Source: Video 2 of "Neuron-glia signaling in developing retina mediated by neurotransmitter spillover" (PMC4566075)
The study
The authors combine two-photon imaging of Müller glial cells with electrical recordings from retinal ganglion cells in isolated, whole-mount retinas of young mice, and use drugs to ask whether and how neurons signal to these glia before eye opening.

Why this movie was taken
It tests candidate neurotransmitters by applying them directly. Retinas are from postnatal day 7 (P7) GLAST-CreER::GCaMP3 mice, in which tamoxifen-induced Cre switches on the calcium sensor GCaMP3 (green, brighter when calcium rises) in Müller cells. The imaged plane is the inner plexiform layer, seen face-on; at P7 the paper describes the thin Müller cell processes crossing this plane as bright puncta. Left panel: ATP. Right panel: acetylcholine (ACh). Each agonist (1 mM) is puffed from a pipette in a series of 100 ms applications; white spots in the movie mark the applications. No blocker is mentioned for this movie. Scale bars 20 µm. Imaging in the study was at 0.74 or 1.7 frames per second; the rate for this movie is not stated.

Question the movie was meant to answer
Does calcium in Müller cells change around the applications of ATP or ACh, and if so when, where, and how do the two panels compare?

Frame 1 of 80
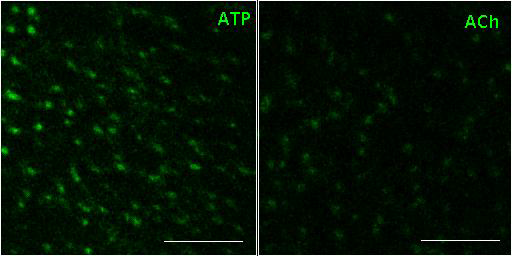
Müller cells, the radial glia of the retina, span nearly its full thickness. Here their thin stalks are cut across in the inner plexiform layer, where amacrine and bipolar cells synapse onto ganglion cells, so each punctum is a process passing among neurites that carry no label. Some in the ATP field look elongated, probably because they cross the plane obliquely.

At P7, before eye opening, starburst amacrine cells are known to release ACh during spontaneous retinal waves, so these glia sit close to a rhythmic transmitter source. Müller cells in other work raise calcium when ATP activates Gq-coupled P2Y receptors and IP3 empties ER stores; muscarinic receptors could give ACh a similar route. The puffs test whether either agonist is sufficient. With no blocker mentioned, a response could also be indirect, through neurons excited by the agonist.

Both fields appear to be at baseline: GCaMP3 marks scattered, separate processes, with no application spot and no coordinated brightening. The processes are brighter in the ATP retina, but GCaMP3 intensity also depends on sensor expression, depth and laser power, so this does not show higher resting calcium. Each field must be compared with its own baseline. One frame cannot exclude spontaneous activity already under way.

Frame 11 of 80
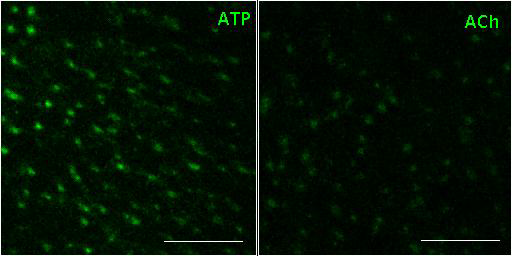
The Müller cells stay close to resting calcium in both retinas. No application is marked yet, and nearly all processes keep the same GCaMP3 signal. The exception is one stalk in the ACh field, in the half away from the ATP panel, which flashes to about two and a half times its resting brightness at frame 9 and is back near baseline by frame 11. Its neighbours do not follow, so this is probably a spontaneous event in one cell, although a single-frame flash could also be noise in a thin, dim stalk.

Resting calcium in glia is generally held low by pumps that return it to the ER or extrude it, so a steady signal fits release and removal in balance. GCaMP3 is too insensitive to rule out small changes, particularly in the dim ACh field. The stretch is also probably short, at most some 14 s if the movie keeps every frame at the study's slower rate, and retinal waves at this age typically come about a minute apart, so the absence of a shared rise does not show that these cells lack spontaneous activity.

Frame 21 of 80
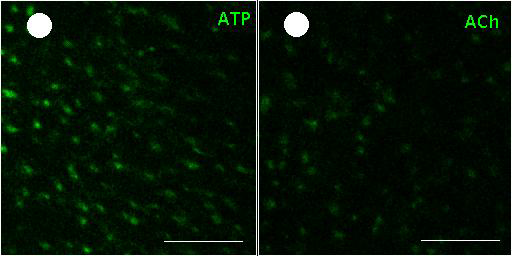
Both agonists have just been applied, as the first spots mark, but the Müller cells have not yet raised calcium as a group: no coordinated brightening appears in either field. Up to this point GCaMP3 was close to steady. The ACh field drifts up by only a few per cent, and the one stalk there that flashed earlier brightens again at frames 17 to 18 and settles, which fits occasional spontaneous activity in a single cell. A rise shared by many cells can therefore be judged against a quiet population.

A delay would be unsurprising. The agonist must diffuse through the neuropil, and a Gq-coupled receptor must then make enough IP3 to open ER channels, which in glia often takes from a fraction of a second to seconds. One frame at the application therefore cannot tell a slow response from none.

ATP-field processes dim by about a tenth and move together by roughly 0.3 µm. The puff has probably nudged the tissue, moving the thin stalks partly out of focus, so this should not be read as falling calcium. The ACh stalks stay in place but also dim by a similar fraction, perhaps because they are pushed along the viewing axis instead.

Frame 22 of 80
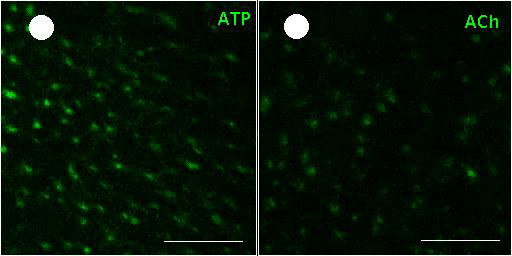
A few Müller cell processes in the ACh retina may be starting to raise calcium. On the side of the field away from the application mark, one stalk that was faint in the previous frame is now clearly brighter in GCaMP3, and a small group nearby is slightly brighter, while most other stalks are unchanged. A shift in tissue position would be expected to affect neighbours together, so this patchiness fits a local calcium rise better, but one frame cannot separate it from spontaneous activity or noise.

If it persists or spreads, ACh may be reaching these processes first, or they may have more receptors. Muscarinic receptors on the glia could drive release from stores, or excited neurons could relay the signal.

The ATP-field stalks show no coordinated rise, with only small, mixed changes. That does not yet argue against purinergic signalling, because the applications are still being marked and store release may lag.

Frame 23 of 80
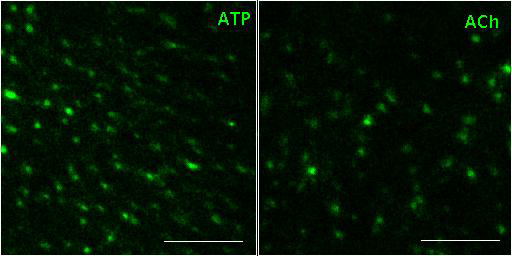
Many Müller cell processes in the ACh retina are now raising calcium, so the earlier tentative reading becomes a population response. GCaMP3 brightens clearly in over a third of the stalks, including one mid-field and many in the half away from the ATP panel, where the first responder keeps rising to nearly five times its resting signal. The half facing the ATP panel is joining but lags. Close neighbours still differ, which argues against a shift in focus and suggests that each process crosses its threshold for calcium release separately, while the difference between halves suggests that ACh reaches the far side first. Muscarinic receptors on the glia or a relay through excited neurons would both fit.

In the ATP retina, about ten scattered stalks brighten by at least half while their neighbours stay unchanged. That selectivity fits the start of a purinergic response better than tissue movement, which would act on neighbours together. The application mark is absent in this frame, so both rises outlast the marked puff.

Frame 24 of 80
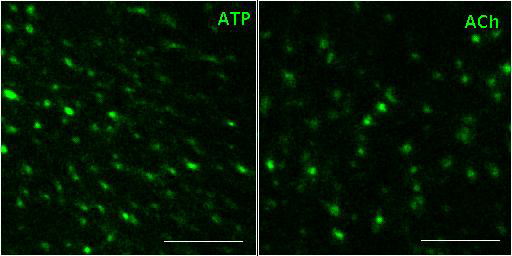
The Müller cell response to ACh reaches its peak. Averaged over the stalks, GCaMP3 is now about twice its resting level, and roughly half the stalks are raised by 50% or more, including a close neighbour of the mid-field responder and many toward the edges. The largest number of responding stalks peak in this frame, so the population is fairly synchronous. It is also ordered in space: the half away from the ATP panel rose first, and a few of its early stalks already fade, while the half facing the ATP panel climbs steeply. Agonist spreading from the far side would explain this, with receptor number and IP3 build-up adding cell-specific delays. A wave passed between glia, or a relay through neurons, is not excluded.

In the ATP retina, nearly a fifth of the stalks are now clearly raised, among neighbours that hold steady or dim. This is a selective response, probably through P2Y receptors, and less widespread than the response to ACh. Brightening that persists after the mark has gone would fit continuing store release or lingering agonist in both retinas.

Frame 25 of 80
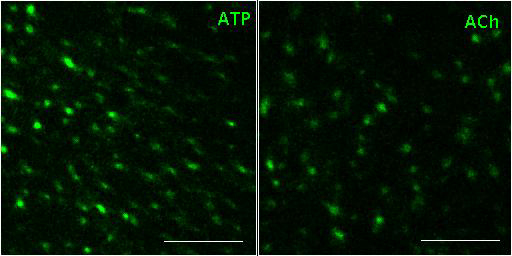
The Müller cell response to ACh passes its peak on one side while it holds on the other. In the half away from the ATP panel, where calcium rose first, GCaMP3 falls by about half its rise, and the mid-field pair also dims. In the half facing the ATP panel the average stays up, because several stalks, including one at the edge nearest that panel, are only now peaking. Opposite changes on the two sides exclude a single focus shift and fit agonist, or a neuronal relay, reaching the near side later. The early cells are probably already returning calcium to stores or extruding it. The response is still strong, with more than half the stalks clearly raised.

In the ATP retina, recruitment also turns over. An elongated stalk in the upper part of the field brightens to well over twice its resting level, as do others on the outer side and low in the field, while an early responder nearer the ACh panel fades. Because the processes keep their positions, local P2Y-driven store release is the likelier explanation. The ATP response remains more selective than the ACh response.

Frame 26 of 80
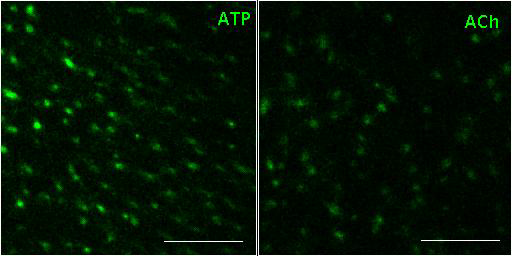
The Müller cells in the ACh retina are clearing calcium together. Most stalks lose GCaMP3 signal in this frame, almost none rise, and the average excess over rest falls to less than half of that one frame ago. The half facing the ATP panel, which rose last, is now the brighter side relative to rest, and about a quarter of the stalks are still raised by 50% or more. A widespread rise that peaks and decays within a few frames in stalks that stay in place fits an evoked calcium transient cleared by pumps, whereas a focus change would not have produced the ordered rise before it.

In the ATP retina, calcium is also falling in most responders, including several that rose first. The elongated upper stalk hardly changes from its peak, and another small stalk in the middle of the field is still brightening. This staggering fits cells that start and end release at their own times. No application is marked here, so both responses have outlasted the marked puff and are ending without further agonist.

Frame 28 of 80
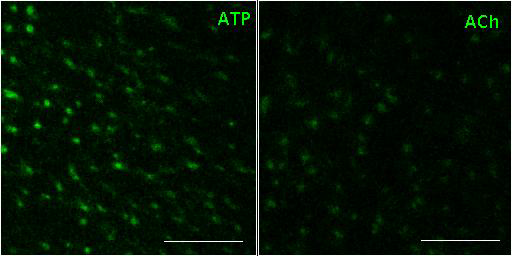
The Müller cells complete their response to the first puff. In the ATP retina, the elongated upper stalk loses GCaMP3 signal stepwise from its peak to near rest by frame 28, and a bright round stalk below it also fades. Several neighbours hold steady, and a small round stalk in the half away from the ACh panel begins to brighten, so a focus shift explains this poorly. A rise and multi-frame decay confined to single processes fits local transients, with pumps returning calcium to the ER or out of the cell. The late stalk could be a delayed P2Y response or a spontaneous event.

The ACh stalks fall the rest of the way to their resting level by frames 27 to 28 and are no dimmer than before the puff beyond a few per cent. Returning to baseline, rather than sinking steadily past it, fits clearance of an evoked transient and not focus drift. No application is marked now. The ACh transient has therefore risen and ended within about six frames of its mark.

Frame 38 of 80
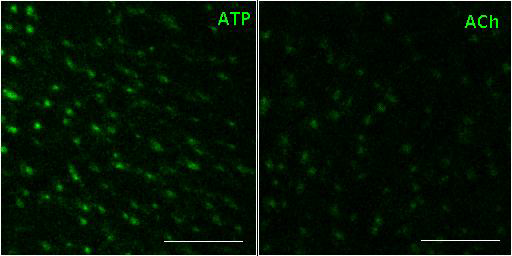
The Müller cell populations are quiet over this interval, but single cells in the ATP retina still produce calcium transients. The small round stalk in the half away from the ACh panel peaks at frame 29, at almost twice its resting GCaMP3 signal, and is back near rest by frame 31. A stalk at the edge facing the ACh panel, which had also responded soon after the first puff, then jumps to more than three times its resting signal at frame 32, falls by half at frame 33 and is near rest by frame 34. A dimmer stalk on that side brightens at frames 33 to 34. Neighbours do not move or brighten with them, and transients just after the puff were no longer than this, so these are probably real calcium events.

They come eight to thirteen frames after the mark, with no new application. They could be spontaneous, or late release in cells where ATP, its breakdown products or IP3 linger. Such stragglers mean that one late stalk after a puff is weak evidence by itself; shared timing is stronger.

The ACh stalks stay at rest throughout, with no rebound and no late responder.

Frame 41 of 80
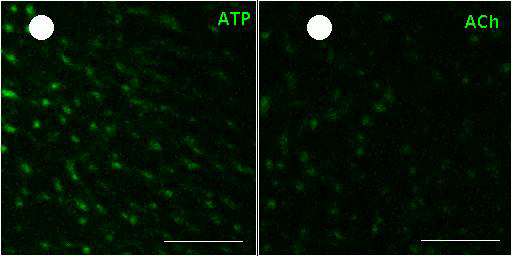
The Müller cells have just received a second puff of each agonist and have not yet raised calcium in either retina. Up to the application, GCaMP3 in the stalks only flickers. At the mark, many ATP-field processes dim and move together by about 0.2 to 0.4 µm, some looking smeared, while the ACh stalks stay in place and dim slightly. The ATP field did much the same at the first puff, which strengthens the view that ejected fluid pushes these thin stalks partly out of focus; calcium clearance would not move them.

Both populations had recovered from the first response well before this puff, ACh fully and ATP apart from a few late single-cell events. In other tissues ectonucleotidases degrade ATP and acetylcholinesterase splits ACh, and diffusion dilutes both, so little agonist probably carries over. This application is therefore a fresh test of whether the first response repeats. Because IP3-driven store release can lag, the next frames, once the ATP tissue settles, will show it.

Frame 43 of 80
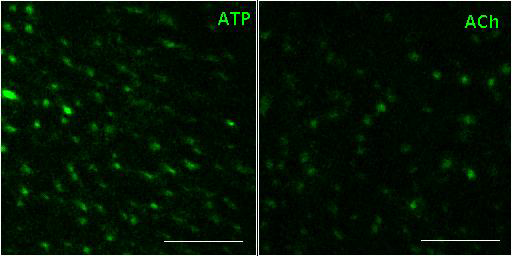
Müller cells in the ACh retina are now raising calcium as a group after the second puff. GCaMP3 begins to lift in frame 42, and by frame 43 it brightens clearly in many stalks in the half of the field away from the ATP panel, several of them almost invisible at the puff. Stalks in the other half barely change, apart from one bright mid-field process. Because these stalks stay in place, a focus shift across the whole field explains this poorly. The earliest responders to the first puff lay on the same side, so agonist probably arrives from there, although the pipette position is not shown.

In the ATP retina, a few scattered stalks brighten strongly, including one at the outer edge and one further inside, while many others only sharpen as the tissue settles. These selective rises fit P2Y-driven store release.

The short lag suits Gq signalling in the glia, but a neuronal relay remains possible for both agonists.

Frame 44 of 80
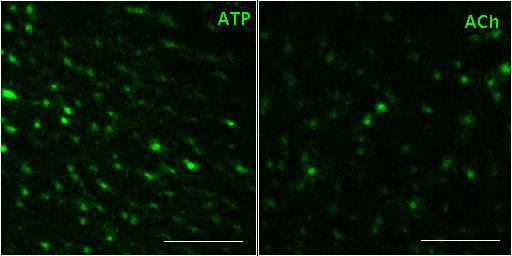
Müller cells are still being recruited after the second puff, one process at a time. In the ATP retina, calcium rises sharply in a round stalk in the lower middle of the field, an elongated one nearer the ACh panel and one member of a close pair toward the opposite edge. Close neighbours hold steady or dim, and the stalks keep their positions, so the tissue settling after the puff no longer explains these rises. The early responder at the outer edge stays bright. This strengthens the case for an ATP response, with each cell probably crossing its IP3 threshold for store release at its own time.

In the ACh retina, the partner of the bright mid-field stalk brightens, as do one at the far edge and one in the half facing the ATP panel. Several stalks that were bright a frame ago already fade. The response is therefore less regional than I suggested at frame 43, and probably brief in some processes. Direct receptor action and a neuronal relay both remain possible.

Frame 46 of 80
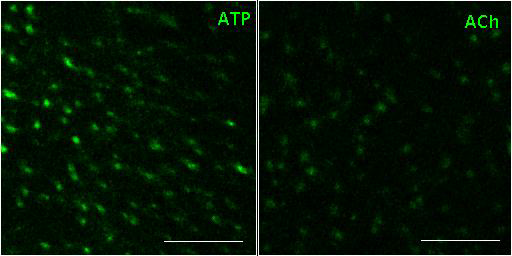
Calcium is falling back across the Müller cells of the ACh retina, while those in the ATP retina take turns. In the ACh field, GCaMP3 dims in nearly every responder over two frames, including the mid-field pair and the stalk at the far edge, and the processes stay in place. The first puff was also followed by a brief rise and then widespread dimming at a similar delay. That repeat supports an evoked transient cleared by calcium pumps. Far fewer ACh stalks took part this time, and those in the half facing the ATP panel contributed little, so the glia or the relay to them may have desensitized, or less agonist may have arrived.

In the ATP field, the round and elongated responders and the close pair fade, but a stalk just below the pair brightens sharply by frame 46. The elongated upper stalk that peaked at frames 25 to 26 and another near the ACh panel are raised in both new frames. Staggered store release through P2Y receptors would fit, with ATP or IP3 outlasting the puff in some cells. A neuronal relay is still not excluded for either agonist.

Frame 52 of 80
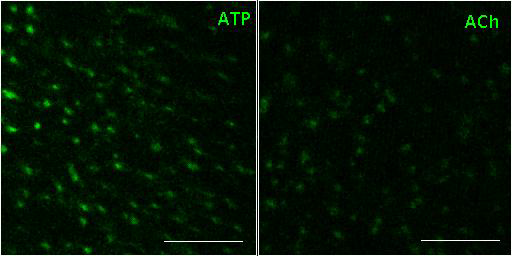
Müller cells in the ATP retina are ending their calcium transients one process at a time. The elongated upper stalk fades first, by frame 47. The round stalk below the close pair holds until then, drops sharply at frame 48 and stays dim. The responders near the ACh panel also decline by about frame 49. Meanwhile a stalk low on that side peaks around frames 47 to 48, and one in the far upper corner brightens modestly before fading.

Steady neighbours argue against a focus shift. Brief rises scattered over several frames fit cell-by-cell IP3-driven release, probably ended as ectonucleotidases remove ATP and SERCA pumps refill the ER. The upper stalk has now risen and fallen after both puffs, which favours an evoked response over a spontaneous one.

The ACh stalks level off at baseline with hardly any late responder, so their response ended sooner as a population. Both agonists started and peaked at much the same time, about three frames after the mark; what differs is that ATP cells scatter more widely around it. Neither time course separates glial receptors from a neuronal relay.

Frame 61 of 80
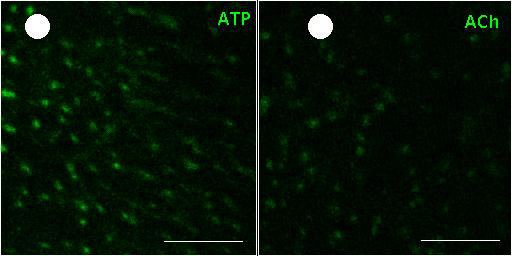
The Müller cells sat at resting calcium between the second response and the third puff, which has just been marked. In both retinas, the GCaMP3 signal in the stalks only flickers through frame 59, and no process shows a rise that lasts. This quiet strengthens the case that the earlier transients were evoked: cells became active within a few frames of the second puff and not before the third, although occasional spontaneous events remain possible.

At the mark, many ATP-field stalks dim and shift together again, especially in the half nearer the ACh panel, while the ACh stalks keep their places. A third repeat makes a mechanical push from the ejected fluid the best reading, not calcium clearance.

Marks have come about every 20 frames, long enough for both populations to settle. Stores have probably refilled, at least partly, and receptors may have recovered from desensitization; whether the same stalks respond again will test that.

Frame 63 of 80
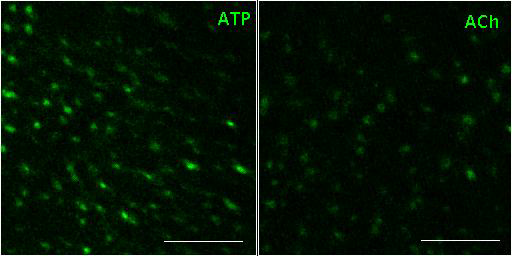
Müller cells are raising calcium again within two frames of the third mark, in both retinas. In the ATP field, one stalk near the edge facing the ACh panel leads, with GCaMP3 already bright in frame 62 and brighter in frame 63, when two elongated stalks below it and a few lower in the field also rise strongly. Many others only sharpen as the tissue settles, but these outshine their neighbours. More of these first responders lie in the half nearer the ACh panel, so that side may receive ATP earlier. The tissue itself shifts about equally in both halves, so the extent of displacement does not predict which cells respond.

The ACh stalks are still near baseline in frame 62; by frame 63 several in the half away from the ATP panel brighten, while the mid-field ones barely change. That repeats the regional onset at frame 43, favouring uneven agonist delivery.

A third response locked to a puff makes spontaneous activity an unlikely explanation, and at least some cells had recovered enough to respond. Glial P2Y and muscarinic receptors would fit, but so would a neuronal relay.

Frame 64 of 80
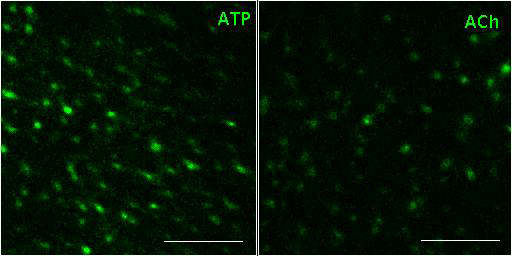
Müller cells in the ATP retina are handing over from early to later responders. Calcium now rises sharply in a large round stalk in the middle of the field, two smaller ones further from the ACh panel and two low in the field. Meanwhile the leading stalk near the ACh panel, an elongated one below it and two others lower in the field already lose GCaMP3 signal. Opposite changes in close neighbours that hold their positions rule out tissue settling as the main cause. The earliest responders lay nearer that edge, so a delay from ATP diffusion is plausible, but differing IP3 thresholds would also scatter onsets.

In the ACh retina, two mid-field stalks brighten clearly, along with one at the far edge and several fainter processes. Mid-field and far-edge stalks also brightened three frames after the second mark, so some of the same cells are probably responding again with similar delays. That suggests reproducible differences in agonist exposure or receptor coupling, whether ACh acts directly or through neurons.

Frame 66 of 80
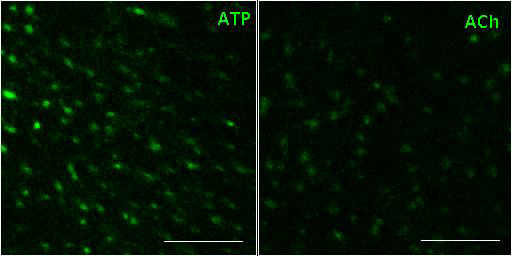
Calcium is already falling across the Müller cells of the ACh retina, while in the ATP retina single cells keep starting and stopping at different times. In the ACh field, GCaMP3 drops in the mid-field stalks at frame 65, and the far-edge responder fades by frame 66; one stalk in the upper far corner peaks at frame 65. Broad dimming four to five frames after all three marks further favours a brief evoked transient cleared by pumps over focus drift.

In the ATP field, the large round stalk holds through frame 65 and then fades with several low responders. An outer-edge stalk is modestly raised, and an elongated stalk at the upper edge of the field flares to almost four times its resting signal at frame 65 and is still bright at frame 66. That stalk also rose after both earlier puffs, but earlier in the response. The elongated upper stalk that had been late after puffs one and two does not respond this time. The leading stalk near the ACh panel stays raised throughout, so late activity is not confined to one side. Cell-specific thresholds and release times explain this better than a front of ATP crossing the field. A glia-to-glia relay is not excluded.

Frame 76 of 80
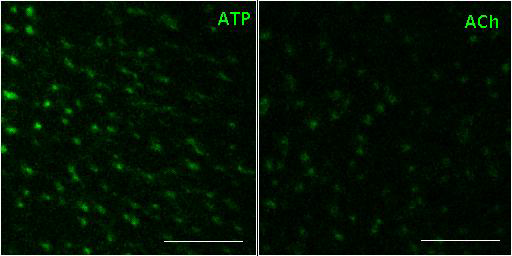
Müller cells in both retinas are clearing calcium after the third puff, and the last ATP responders fade one by one. The elongated stalk at the upper edge loses its GCaMP3 signal through frame 67 and is near rest at frame 68. The stalk near the ACh panel that led this response also fades stepwise, still about doubled at frame 68 and gone by about frame 70. Meanwhile a few stalks flare only now: a small central one at frame 67, and one in the upper part of the field that peaks at frame 68 and fades by frame 70. That last cell was among the early responders to both earlier puffs, so a cell's place in the order is not fixed. Changing agonist exposure or store filling could shift it. Most neighbours hold their signal and position, so a focus shift is unlikely.

The ACh field is at rest by frame 67 and stays level. The ATP response therefore again has the more staggered tail. ATP breakdown, calcium pumping and receptor desensitization could all contribute. Neither decay separates direct glial activation from a neuronal relay.

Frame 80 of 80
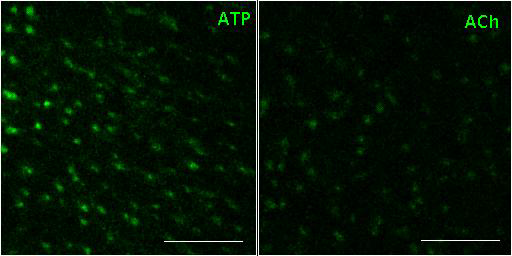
The Müller cells are back at resting calcium in both retinas and essentially stay there to the end of the movie. The same stalks persist in each field, and there is no fourth application mark. One dim process near the ATP-panel side of the ACh field brightens modestly from frame 78, alone and out of step with any puff, so it is probably spontaneous or a slight change of focus.

This quiet completes the comparison. After each of three marks, calcium rose within about two to three frames in both retinas and the populations recovered before the next mark. The first ACh response was the largest: about 60% of the stalks took part, against a third and then just over a quarter, with the half facing the ATP panel dropping out most. Resting signal did not fall, so bleaching is an unlikely cause; receptor desensitization, incomplete store refilling or weaker delivery could each explain it. ATP recruited about a quarter of its stalks every time, more scattered in time.

Either agonist is therefore probably sufficient to raise Müller cell calcium, but puffs without a blocker cannot separate glial P2Y or muscarinic receptors from a neuronal relay.

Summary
Müller glia span the retina, and their stalks cross the inner plexiform layer, where agonist can reach them directly or through excited neurons. Apart from rare events in single cells, they rested until the first marked puff and raised calcium after all three puffs, marked 20 frames apart (frames 21, 41, 61).

In the ACh retina, stalks rose within about two to three frames, peaked about three frames after each mark and were near rest by six. The half away from the ATP panel always led. The first response was the strongest: about 60% of the stalks joined and average GCaMP3 doubled at frame 24. About a third joined after the second puff and just over a quarter after the third, mostly in the leading half.

In the ATP retina, about a quarter of the stalks responded to each puff, among steady neighbours. They peaked at similar delays but more scattered, the last fading by about frames 49 and 70 after puffs two and three. Single transients of a stalk also lasted about two frames in both retinas. In other work, ATP raises calcium in isolated salamander Müller cells through phospholipase C, IP3 and ER stores (PMC5821311), and M1 muscarinic receptors carry much of the wave-driven calcium rise in mouse Müller stalks (PMC8806189). Both would fit, but this movie does not show the receptors.

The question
Yes: calcium rises after applications of both agonists. ACh recruits stalks across the field the first time and mainly one half afterwards, fairly synchronously (frames 22–26, 42–46, 63–66). ATP recruits a patchier, more staggered set (frames 23–27, 43–49, 62–69). Population quiet before each puff and three repeats make spontaneous activity an unlikely explanation, although a few lone ATP-field events (frames 28–34) and one ACh stalk before the first puff (frames 9 and 17–18) show that single cells can fire out of step.

The movie answers timing and location clearly, but the comparison only partly: each panel is one retina, with different brightness and unknown pipette position. It does not show whether glial receptors or a neuronal relay act. Tissue movement of about 0.2 to 0.4 µm at ATP puffs confuses the first frames after each mark.

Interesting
1. The ACh response shrank from puff to puff while the number of ATP responders held steady. Receptor desensitization, slow store refilling or drifting delivery could cause this; bleaching is unlikely because the resting signal did not fall. Confident of the decline here, unsure of the cause. Test: lengthen the interval between puffs, and puff with a tracer dye to monitor delivery.

2. ATP responders were more scattered in time than ACh responders, although onsets and durations in single stalks were similar. ATP may linger, or its breakdown products or glia-to-glia release may recruit later cells. An upper stalk that was late after two puffs stayed silent after the third, and another moved from early to late, so the order is not a fixed cell property. Fairly sure of the difference here, less so that it generalizes. Test: deliver both agonists in the same field with a tracer, then block ectonucleotidases, gap junctions or P2Y receptors.

3. ATP-field stalks shifted together at the marks, and Müller cells in other work carry stretch-activated TRPV4 channels (PMC6181316), so mechanical force could contribute. Against this, ACh stalks responded with almost no sideways movement, and in the study's companion movie at P9, puffs of ACSF alone dimmed and slightly moved stalks without a coordinated calcium rise, while glutamate puffs raised calcium. A main mechanical cause is therefore unlikely, but that control is another retina and age. Test: puff ACSF at matched pressure in this field, and ATP with P2 receptors blocked.

